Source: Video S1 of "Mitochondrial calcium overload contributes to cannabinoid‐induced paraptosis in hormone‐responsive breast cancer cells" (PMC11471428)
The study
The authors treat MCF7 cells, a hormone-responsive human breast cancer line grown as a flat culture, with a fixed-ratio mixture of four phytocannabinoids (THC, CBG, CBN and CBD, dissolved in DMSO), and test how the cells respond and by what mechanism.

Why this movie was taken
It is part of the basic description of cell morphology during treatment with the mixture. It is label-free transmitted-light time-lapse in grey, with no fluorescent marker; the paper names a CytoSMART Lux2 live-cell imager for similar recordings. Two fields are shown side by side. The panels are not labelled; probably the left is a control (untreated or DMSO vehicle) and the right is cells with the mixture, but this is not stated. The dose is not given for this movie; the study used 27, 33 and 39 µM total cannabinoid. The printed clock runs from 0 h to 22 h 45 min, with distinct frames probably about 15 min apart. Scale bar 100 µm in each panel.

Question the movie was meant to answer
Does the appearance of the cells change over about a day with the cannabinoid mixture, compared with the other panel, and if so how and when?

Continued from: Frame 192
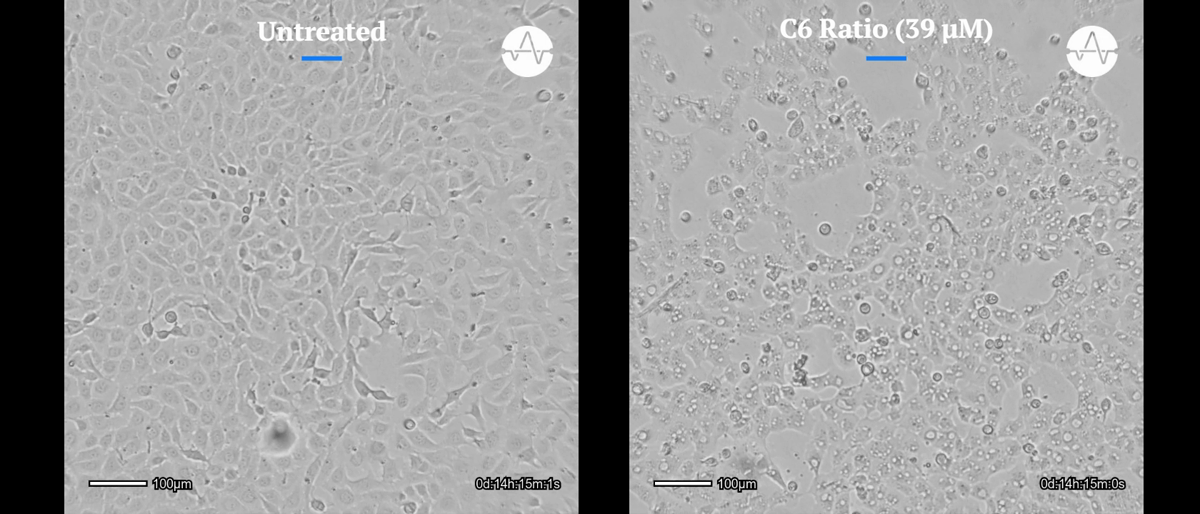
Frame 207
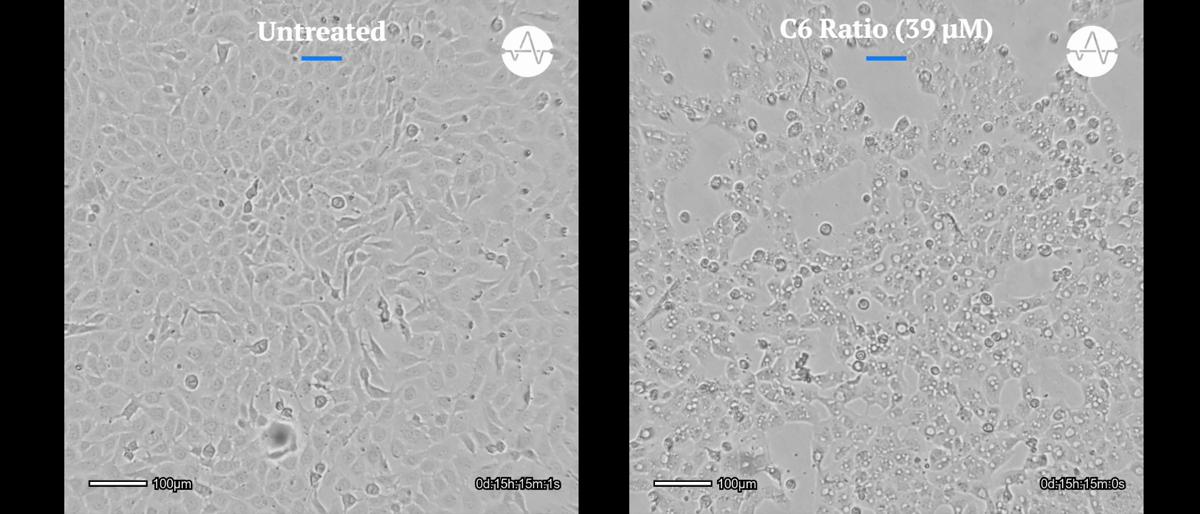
The treated sheet goes on losing anchorage, mainly at its free borders. Beside the central space a cell that is lumpy and blebbing through 14 h 45 min becomes a compact, dark-edged body by 15 h, a second does so next to it by 15 h 15 min, and neither re-spreads. The space near the lower edge gains a sharper, smoothly curved border. Such an edge suggests that contractile tension in the remaining cells is poorly opposed by adhesion. Round cells become more conspicuous on the denser side, and the central round cell is still undivided after more than seven hours. Most cells stay attached and full of vacuoles, without clear further swelling.

Untreated cells show the opposite outcome at their own gap. Angular cells at its border round up by 14 h 30 min, with touching round cells by 14 h 45 min that elongate by 15 h, while neighbours spread inward and the gap largely fills by 15 h 15 min. Untreated gaps are therefore transient, probably closed by migration and post-mitotic spreading. Most treated spaces persist or grow, although the one that opened second, beside the central space, has been almost wholly re-covered by vacuolated cells, so closure is impaired and not abolished.

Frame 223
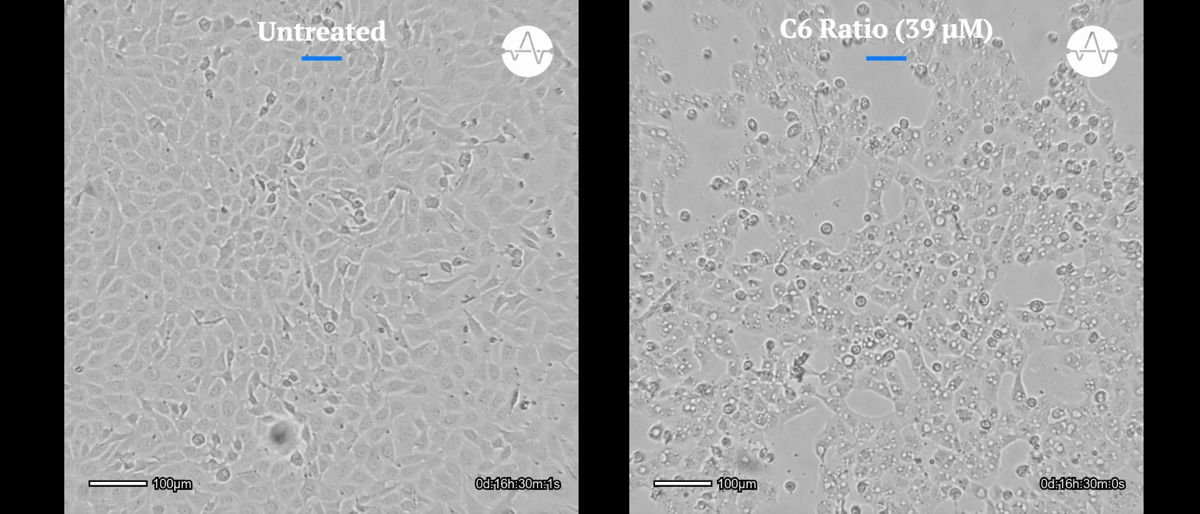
The treated sheet is turning from a continuous layer into strands of vacuolated cells around open spaces, yet division has not stopped entirely. Between 15 h 15 min and 16 h 30 min the space near the lower edge grows from about 3,500 to 6,500 µm², others in the lower and denser parts become better defined, and an oval one stands out beside the central space across a narrow bridge of cells. Cells at these borders probably bear contractile tension along smooth, curved rims and stay anchored at fewer points. In the open space on the denser side, a stretched cell still elongated at 16 h draws into a compact body with thin tails by 16 h 15 min, probably as its adhesions give way.

At the upper rim of that same space a round, vacuolated cell elongates at 15 h 30 min, is two similar bodies by 15 h 45 min, and both flatten by 16 h to 16 h 15 min. This looks like a completed division with prompt re-spreading, so rounded treated cells need not all be dying or arrested. The central round cell remains undivided after more than eight hours.

Untreated cells keep dividing: successive round cells become pairs at 15 h 30 min, 15 h 45 min, 16 h and 16 h 15 min, and most re-spread quickly.

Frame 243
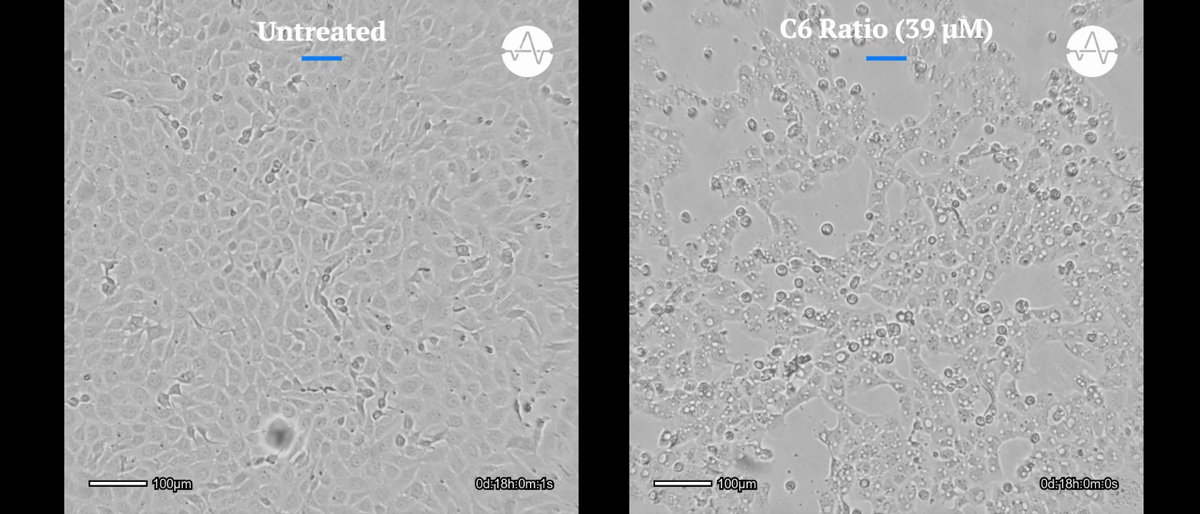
The treated cells keep retracting, but slowly, so the layer moves further toward strands around open spaces without abruptly collapsing. Between 16 h 30 min and 18 h the large spaces persist, and bare areas become more evident beside the central space and on the denser side. Cells along these borders form tighter rims, probably because contractile tension still exceeds what the remaining adhesions resist. The tailed cell in the space on the denser side becomes rounder with shorter tails, and does not re-spread. The central round cell remains undivided after more than ten hours. Vacuoles persist, without widespread blebbing; loss of membrane integrity cannot be judged without a viability marker.

Untreated cells keep turning over rapidly. One rounded by 16 h 30 min is a pair by 16 h 45 min, and two others round at 16 h 45 min are pairs by 17 h. A gap opened beside one of these by 16 h 45 min has largely closed by 17 h 45 min as neighbours and daughters spread, again showing reversible loosening.

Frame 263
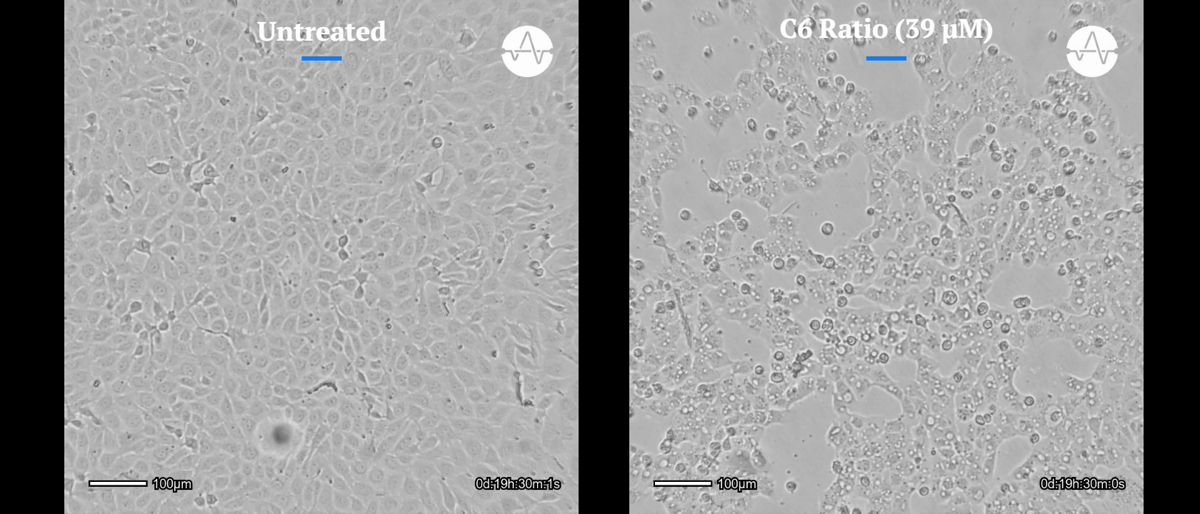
The treated cells continue to retract, so the remaining layer is increasingly divided by open spaces. Between 18 h and 19 h 30 min the space at the lower edge widens to become the largest in the sheet, the ones on the denser side gain sharper borders, and another stands out beside the lower debris clump. Tension along these free rims probably still exceeds adhesion. The central space does not grow, and the oval one beside it narrows, so strands also shift and not every hole simply enlarges.

Near the clump, more cells are compact and round by 19 h 30 min. One dark, round cell becomes lumpy and irregular from about 19 h 15 min, suggesting blebbing or fragmentation, though a single cell does not identify the death pathway. The central round cell is still undivided after about 12 hours, and vacuoles persist.

Untreated cells still complete mitosis: angular cells beside a small gap form a round cluster by 18 h 15 min, which re-spreads from 18 h 45 min. Reversible rounding there contrasts with persistent rounding under treatment.

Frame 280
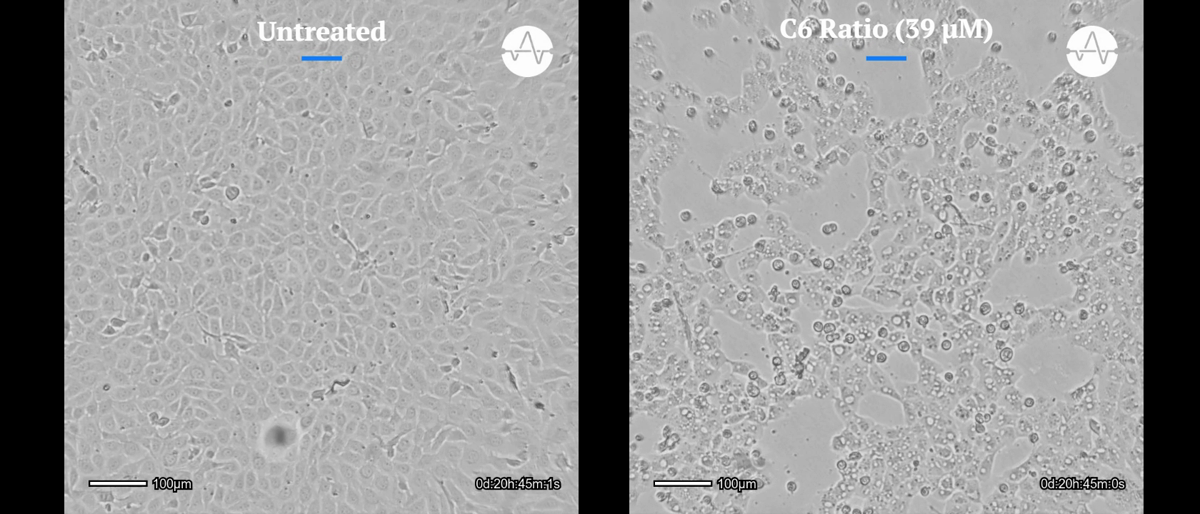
The treated round cell inside the central space changes shape after about 12 hours as a sphere. It is single at 20 h, shows two overlapping lobes at 20 h 15 min, and looks like two touching bodies by 20 h 30 min to 20 h 45 min. Late mitosis could look like this, but the cell reached its round state by contracting and blebbing at a gap edge, so renewed blebbing or fragmentation is at least as likely. Equal daughters that re-spread would favour division; neither body has flattened yet.

Elsewhere the treated layer loosens slowly. Two touching round cells at the rim of this space swing from a stacked to a side-by-side arrangement by 20 h 45 min, as expected if few adhesions hold them. The large spaces persist between vacuolated strands, and round cells line several of their rims. With total open area nearly constant over this hour, contraction and remaining adhesion seem close to balance.

Untreated cells that were angular beside a small gap at 19 h 30 min round up by 19 h 45 min and are largely flattened by 20 h 45 min, so the layer again re-closes.

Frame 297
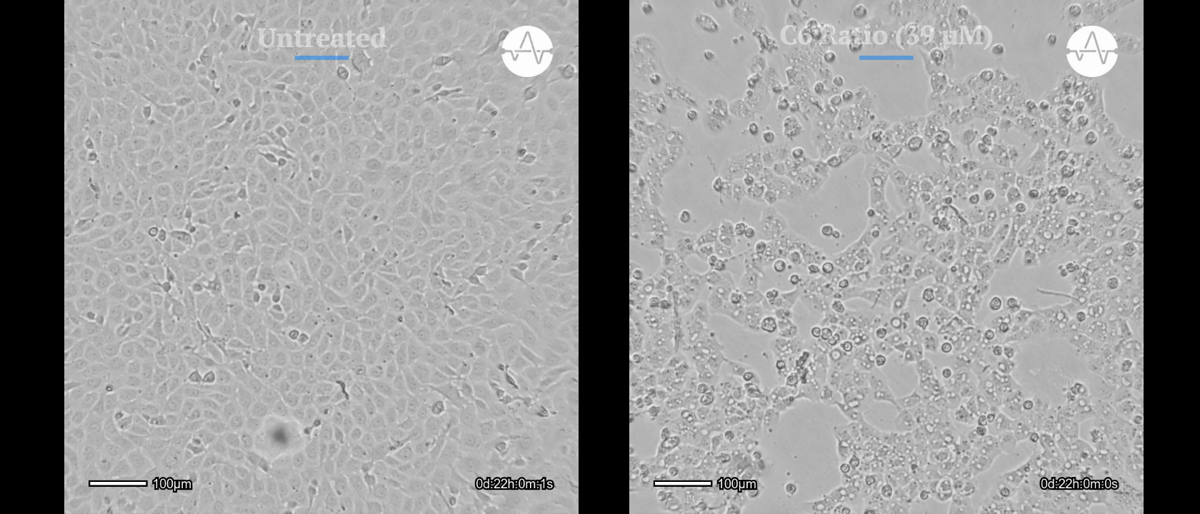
The treated central cell still does not re-spread, and its lobes keep changing, which argues against a completed division. The two bodies nearly merge at 21 h, separate into a dumbbell by 21 h 15 min with the smaller lobe on one side, and from 21 h 30 min to 22 h the smaller lobe lies on the other side and shrinks. A large bleb pushed out and remodelled by a contractile cortex fits this better than two daughters, with rotation adding to the change; a failed mitosis is not excluded.

The treated layer also reopens within its strands. Beside the central space, the oval gap that had narrowed to a thin slit by 20 h 45 min becomes a broader, lens-shaped space by 21 h 15 min to 21 h 45 min, and it persists at 22 h. Tension probably still exceeds cell-cell and substrate adhesion. Some cells have rounded while still packed with vacuoles, so detachment does not require the swelling to resolve. Membrane integrity remains untested.

Untreated cells enter another burst of division: one round at 21 h 45 min is a pair by 22 h, and several other round pairs stand out within a layer that remains continuous.

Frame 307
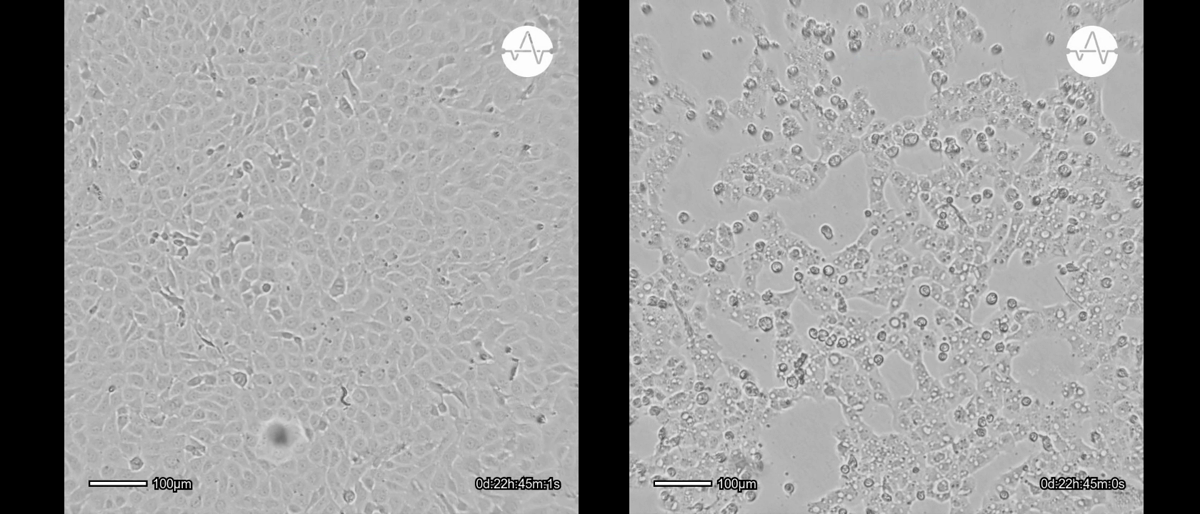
The treated central cell pulls its two bodies back into one, which argues against completed division. It is still an unequal dumbbell at 22 h 15 min, but a single oval by 22 h 30 min to 22 h 45 min. The smaller lobe was probably a large bleb being retracted by cortical actomyosin, or a cleavage furrow that regressed; rotation could also hide one lobe. If this is retraction, the cell still has a working cortex and is not simply an inert corpse.

Around it, cells part further beside a pale space under the upper strand, while a rounded neighbour becomes lumpy. The strands otherwise hold and remain vacuolated, so the day ends with retraction and failed adhesion following vacuolation by hours. The order suggests a link but does not prove one, and death remains untested.

Untreated round pairs present at 22 h largely elongate and flatten by 22 h 45 min, leaving a continuous, vacuole-free layer.

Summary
MCF7 cells keep a flat epithelial sheet by balancing actomyosin tension against cell-cell junctions and substrate adhesion, while division replenishes it. Untreated cells, sparse and angular at 0 h, migrate and divide throughout. Rounding there usually ends in paired daughters that re-spread within about an hour, and small gaps close, so the layer becomes nearly continuous between 12 and 16 h and remains so at 22 h 45 min.

Cells given 39 µM of the mixture start as a nearly closed sheet and still divide for about 2 h. Vacuoles appear from 1 h 45 min to 2 h, fill most cells by 4 h 45 min and then plateau, probably as water entry and fusion meet membrane limits. Retraction starts as swelling levels off: small gaps open from about 5 h, single cells contract and bleb from about 6 h, and gaps enlarge and multiply for the rest of the day. By 22 h 45 min vacuolated strands and many round cells surround open spaces that cover roughly an eighth of the field, probably because tension exceeds weakened adhesion.

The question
Yes. The treated cells change strongly, first by vacuolation (from about 1 h 45 min, nearly universal by 4 h 45 min), then by retraction, rounding and break-up of the sheet (local from about 5 h, marked by 18 h). Comparing 0 h with 4 h 45 min shows the vacuoles; 8 h 30 min, 18 h and 22 h 45 min show the loss of cohesion, while untreated cells close their layer.

The movie answers whether, how and when clearly for these two fields. It answers cause only partly: the control is labelled untreated, so a DMSO effect is not excluded, starting densities differ, and only one dose appears. The same treated recording serves as the mixture-alone panel of the DIDS movie, so that is not a repeat. A separate mixture-alone field, in the cycloheximide movie, does vacuolate, but later (about 3 to 4 h), with larger vacuoles and milder break-up. Vacuole identity and death are untested here. In earlier work with this mixture, vacuoles did not take up a neutral-lipid stain, an ER stain surrounded them, and annexin V, mitochondrial and cell-cycle assays showed early apoptosis, rounded mitochondria and G2 arrest [PMC7587381].

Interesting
Vacuoles precede the first gaps by about 3 h. With DIDS, an anion-transport inhibitor, most cells keep few vacuoles and the sheet stays closed; with cycloheximide, vacuoles are smaller yet gaps still open. Swelling may therefore promote the break-up without being its only cause, though either inhibitor could affect adhesion directly and no inhibitor-alone panel is shown. Inhibitor-alone controls and washout, with ER and mitochondrial markers, would test this.

Treated round cells differ in fate. The central one contracts and blebs at a gap edge, stays round for about 15 h and later extrudes and retracts a lobe, which favours lost adhesion over mitotic arrest. Others divide as late as 11 h 15 min and 15 h 45 min. Live H2B and tubulin imaging with a membrane-integrity dye would sort them.

Most treated gaps acquire smooth, curved rims and persist, but one is nearly re-covered between 8 h 30 min and 15 h. This suggests tension on fewer anchors with some motility left, with moderate confidence. Laser-cutting rims, traction force microscopy, myosin inhibition and E-cadherin or paxillin imaging would test it.

